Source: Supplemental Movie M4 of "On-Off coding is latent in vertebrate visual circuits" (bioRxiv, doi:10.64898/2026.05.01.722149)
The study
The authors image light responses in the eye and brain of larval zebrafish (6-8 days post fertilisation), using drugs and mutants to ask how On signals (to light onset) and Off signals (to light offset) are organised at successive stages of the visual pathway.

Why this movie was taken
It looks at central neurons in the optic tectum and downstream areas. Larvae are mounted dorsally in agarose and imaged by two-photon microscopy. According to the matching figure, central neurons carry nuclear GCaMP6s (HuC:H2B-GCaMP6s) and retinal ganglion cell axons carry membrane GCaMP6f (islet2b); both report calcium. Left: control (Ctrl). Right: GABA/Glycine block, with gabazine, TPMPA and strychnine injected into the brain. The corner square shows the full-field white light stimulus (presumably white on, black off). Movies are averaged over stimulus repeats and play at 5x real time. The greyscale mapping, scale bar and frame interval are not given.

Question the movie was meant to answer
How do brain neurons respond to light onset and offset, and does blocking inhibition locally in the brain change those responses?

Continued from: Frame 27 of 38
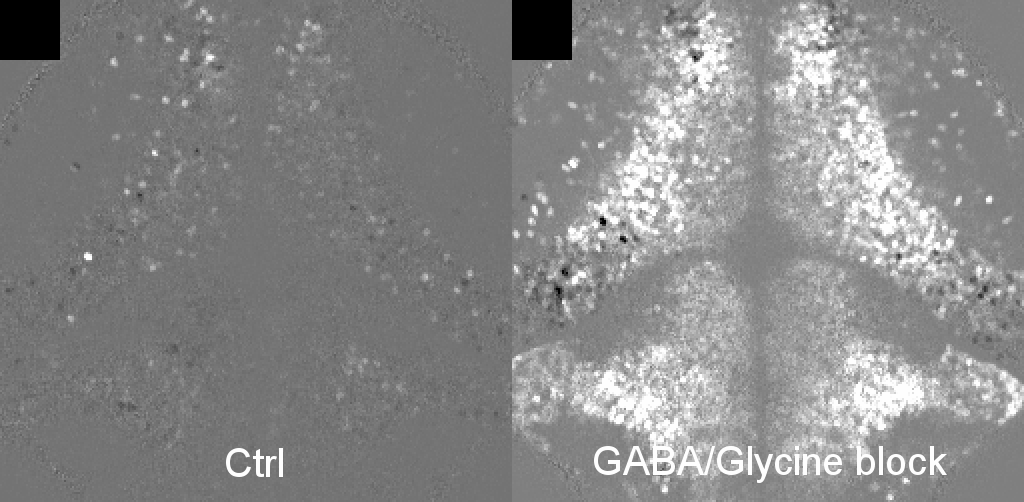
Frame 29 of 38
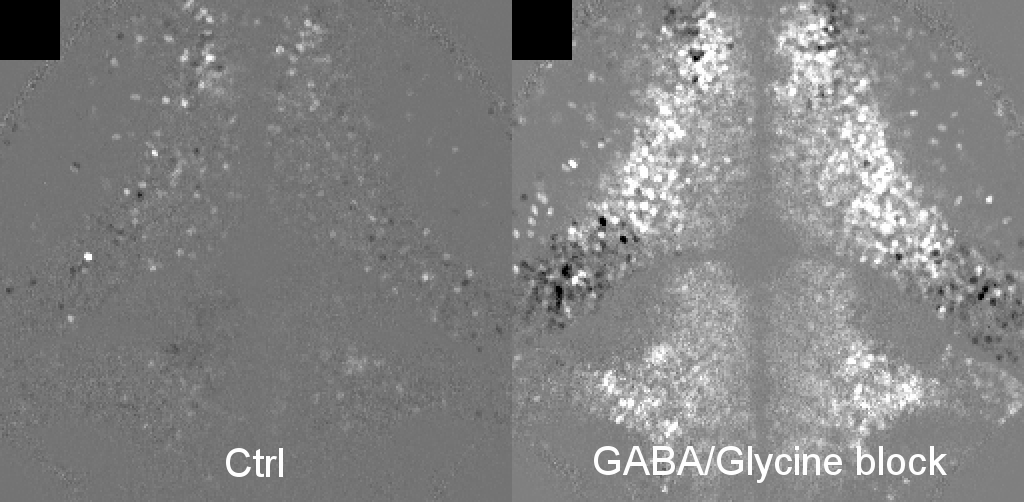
Under block, the Off burst is running down while darkness continues, so the disinhibited circuit does not sustain its response to either light or dark. The hindbrain again falls early: far-lateral neurons approach reference, their neighbours drop from near saturation to separate active cells, and medial neurons fade least. Its decay order is thus similar for On and Off, whereas the tectum's depends on polarity. Posterolateral tectal neurons sink further and the low zone advances into adjoining middle-band cells, yet most of the middle bands stay high. This strengthens the idea of unequal On and Off drive across the tectum, with the hindbrain probably pooling both.

Selectivity also survives cell by cell. A few middle-band neurons stay deeply low among active neighbours, making them On-preferring candidates. A small posterolateral group stays high among low cells. It includes the cluster that was deeply low through the light, so its Off preference now has good support.

Control anterior tectal neurons hold their sparse Off-phase elevation. One small hindbrain patch rises slightly and another dips, without wider recruitment.

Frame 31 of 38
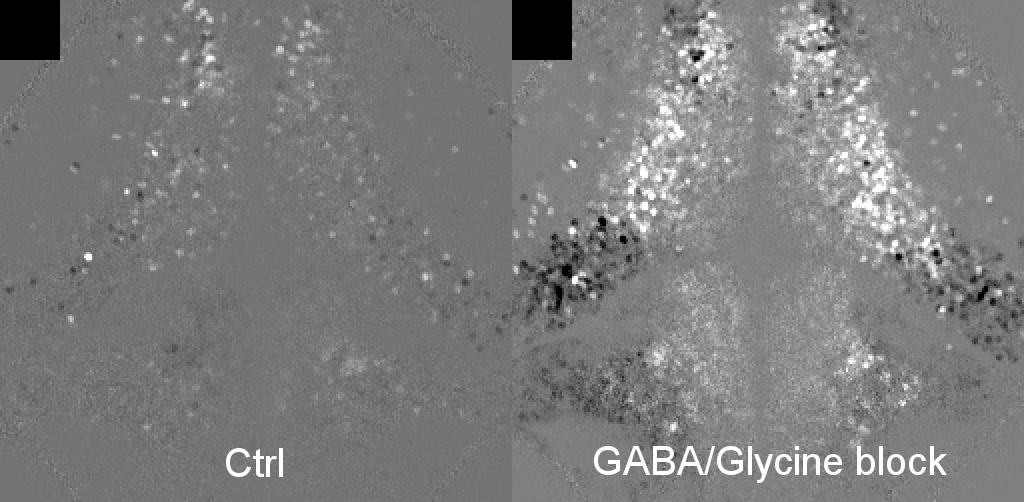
Under block, the Off burst is emptying from the lateral hindbrain while darkness continues. On the leading side most lateral neurons cross below reference within two frames; across the midline the far-lateral cells are crossing while many intermediate ones remain above. Darkness, like constant light, thus does not sustain their response. Medial hindbrain neurons fade but stay slightly above reference. Their rise was later and smaller, so this may reflect delayed drive and a shallower fall rather than strong ongoing firing. A few small clusters bordering the lateral zone stay clearly active, so burst termination is not uniform even among neighbours.

In the tectum, the posterolateral low zone deepens on both sides, more completely on the leading side, with about a quarter to a third of cells still raised. Middle-band neurons thin out but most remain high, while a few more anterior cells drop below reference. The regional contrast with the On phase therefore persists, supporting unequal On and Off drive without fast inhibition, although unequal On and Off peaks could contribute by shifting each cell's reference.

Control neurons hold their sparse Off-phase pattern, with no comparable collapse.

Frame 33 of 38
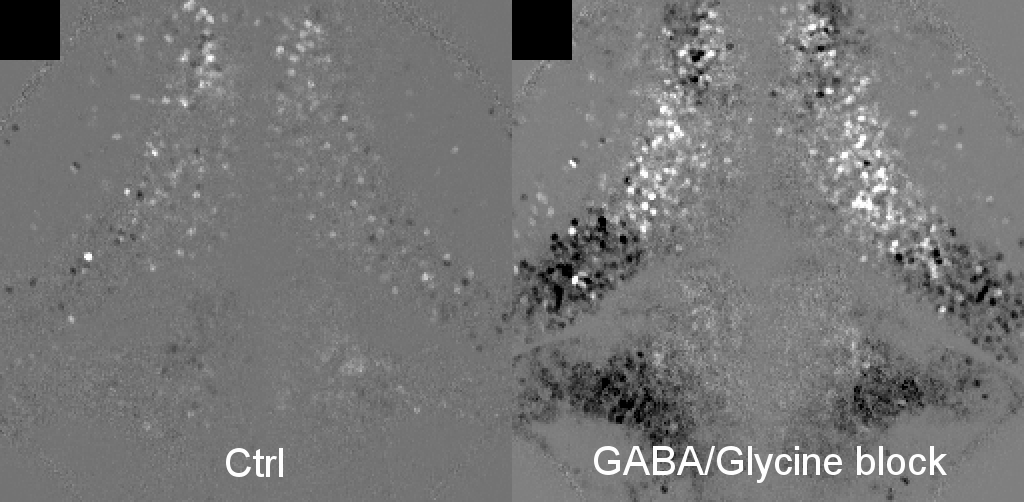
Under block, the hindbrain is returning to its low-calcium state between bursts while darkness continues. Lateral neurons sink well below reference, and the lagging side, still a mix of raised and low cells two frames ago, nearly catches up. The small active clusters bordering this zone fade to around reference, so what I read as uneven burst termination was mostly delay. Medial neurons drift toward reference. The lateral hindbrain has emptied somewhat sooner after its rise than it did in light: far-lateral cells stayed raised for about seven frames against nine or ten, their neighbours about nine against ten. The burst is thus self-limited at both transitions, but polarity still affects its length there, perhaps because the On peak was larger.

In the tectum, anterior and midline-side neurons increasingly drop below reference, and the posterolateral low zone deepens. The middle bands thin, yet many cells stay high, making them the best candidates for prolonged Off drive, although large peaks could also delay their fall. A few isolated posterolateral and neuropil cells remain active too.

Control keeps its sparse Off-phase pattern almost unchanged.

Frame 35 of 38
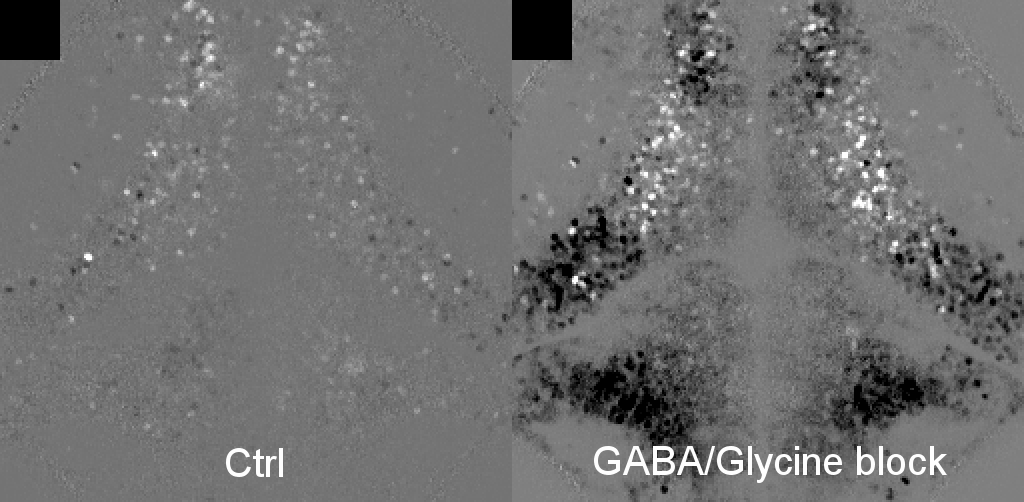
Under block, the Off burst is now clearing from its last hindbrain followers while darkness continues. Medial hindbrain neurons, close to reference two frames ago, slip below it on both sides as lateral cells sink deeper. Their fall trails the lateral fall by more than their rise did, one to two frames against less than one. Later drive alone therefore doesn't account for their persistence; they may have fired longer or cleared calcium more slowly. Only a small cluster beside the lateral zone on the lagging side remains slightly raised. A narrow midline strip stays at reference, probably because few responsive somata lie there.

In the tectum, anterior and midline-side neurons sink further and the posterolateral low zone persists. Middle-band neurons thin to scattered, still strongly active cells, so prolonged Off drive now looks plausible for only this subset; many of the others were probably just slower to decay.

Control neurons keep their sparse Off-phase pattern, again without a collapse.

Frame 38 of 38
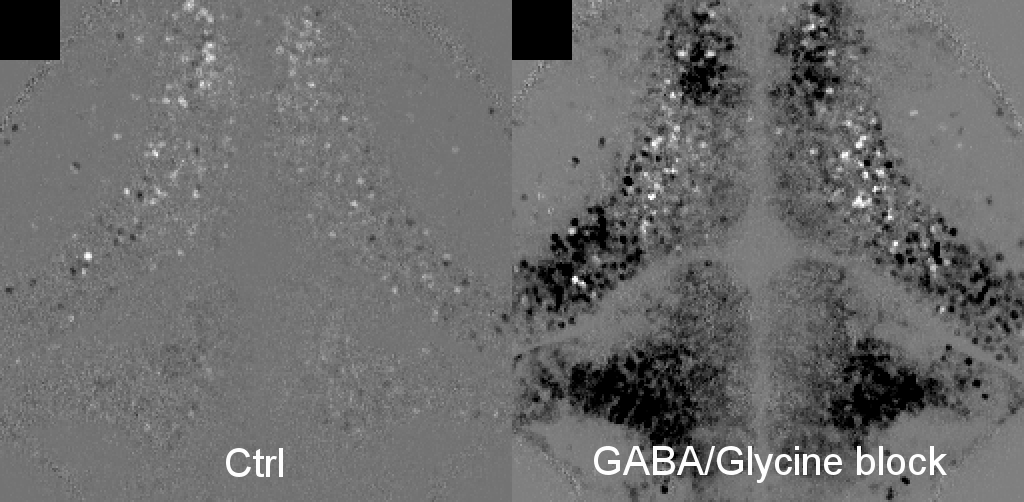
Under block, the brain finishes the cycle near the low-calcium state in which it began, while darkness continues. The lateral hindbrain deepens into a nearly continuous low zone, medial neurons follow on both sides, and the last raised cluster beside it fades to around reference. This supports reading the opening low as the trough between bursts, with each light transition triggering one self-limited event. Anterior and midline-side tectal neurons also keep sinking, whereas the posterolateral zone falls less, probably because it emptied earlier, although the display's lower limit could hide further decline.

Middle-band neurons keep thinning, but a few remain strongly active beside deeply low neighbours, as do a few isolated posterolateral cells. Prolonged Off firing is possible in these cells, as is slow clearance from large peaks. Blocking fast inhibition thus enlarges both responses without erasing cell-specific timing.

Control anterior tectal neurons fade only slightly and the faint hindbrain elevation flattens, so intact inhibition probably keeps both On and Off responses sparse.

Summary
Retinal axons bring On and Off signals to the tectum, where local inhibition normally limits which neurons fire; the hindbrain lies downstream. Times are in frames because the interval is unknown.

In control, responses are small or confined to few cells. Anterior tectal neurons sink slowly through the light (2-19) and recover slowly in darkness (21-31); their elevation at frame 1 matches frame 38, so it is probably left over from darkness. A few neuropil cells respond sharply to light (2-4) or offset (21-22).

Under block, each light transition triggers one large, self-limited burst. Light recruits most of the tectum and hindbrain, lateral hindbrain first (1-4). Middle tectal neurons decay by 8-10, posterolateral ones later, and most regions are low by 18. Offset, between 19 and 20, starts a second burst at the same lateral site (21). It crosses the midline by 22-24; posterolateral tectal cells then fade first while middle cells stay active (27-29). By 38 most regions are low again, though some middle cells remain raised.

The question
The movie answers partly. In this pair of recordings, control responses are sparse and biased toward Off in the anterior tectum (10 against 29), whereas blocked brains respond massively to both transitions (1-4, 21-24): some 86% of detected active cells rise above reference after each. The hindbrain, nearly flat in control, joins both bursts. Polarity is not erased: posterolateral tectum mostly favours On and middle tectum Off (10 against 29), and a small posterolateral cluster, low through light, stays strongly active in darkness (15, 29).

It does not settle whether neurons gain a new polarity, amplify hidden input or are swept into a seizure-like event. Zebrafish larvae lacking a GABA-A subunit have reflex seizures to both light and dark (PMC6899022). Grey seems to be each cell's cycle average, so dark need not mean suppression. The unknown greyscale, saturation and slow nuclear calcium limit comparisons of amplitude and duration. Replicates are not shown, and drug leakage into the eye cannot be excluded.

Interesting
1. Both bursts lead from the same far-lateral hindbrain site on one side (1, 21), about a frame ahead of the other, then spread medially. This could mark a highly excitable entry point, or uneven drug. In another GABA-A antagonist model, seizures run anterior to posterior (PMC6424556). The repeat is clear; the cause is uncertain. Faster imaging, injection on the opposite side and local ablation would test it.

2. Posterolateral and middle tectum decay in opposite order after On and Off (10, 29), on both sides. On and Off drive may be unevenly mapped across the tectum and survive loss of inhibition. I am fairly confident of the pattern, less of the mapping, since cycle averaging can shift apparent decay. Raw traces, varied light durations and imaging of retinal axons in the same fish would help.

3. Each burst ends without GABA-A or glycine receptors, during steady light or darkness (12-18, 31-38), and the lateral hindbrain empties sooner after Off than after On. In intact larvae, cerebellar granule cells mostly respond to light steps in a sustained way (PMC11255392). Synaptic depression, potassium currents or GABA-B could stop the burst. Termination is likely, its mechanism a guess. Cytosolic calcium or voltage imaging, paired stimuli at varied intervals and GABA-B or potassium-channel blockers would test it.

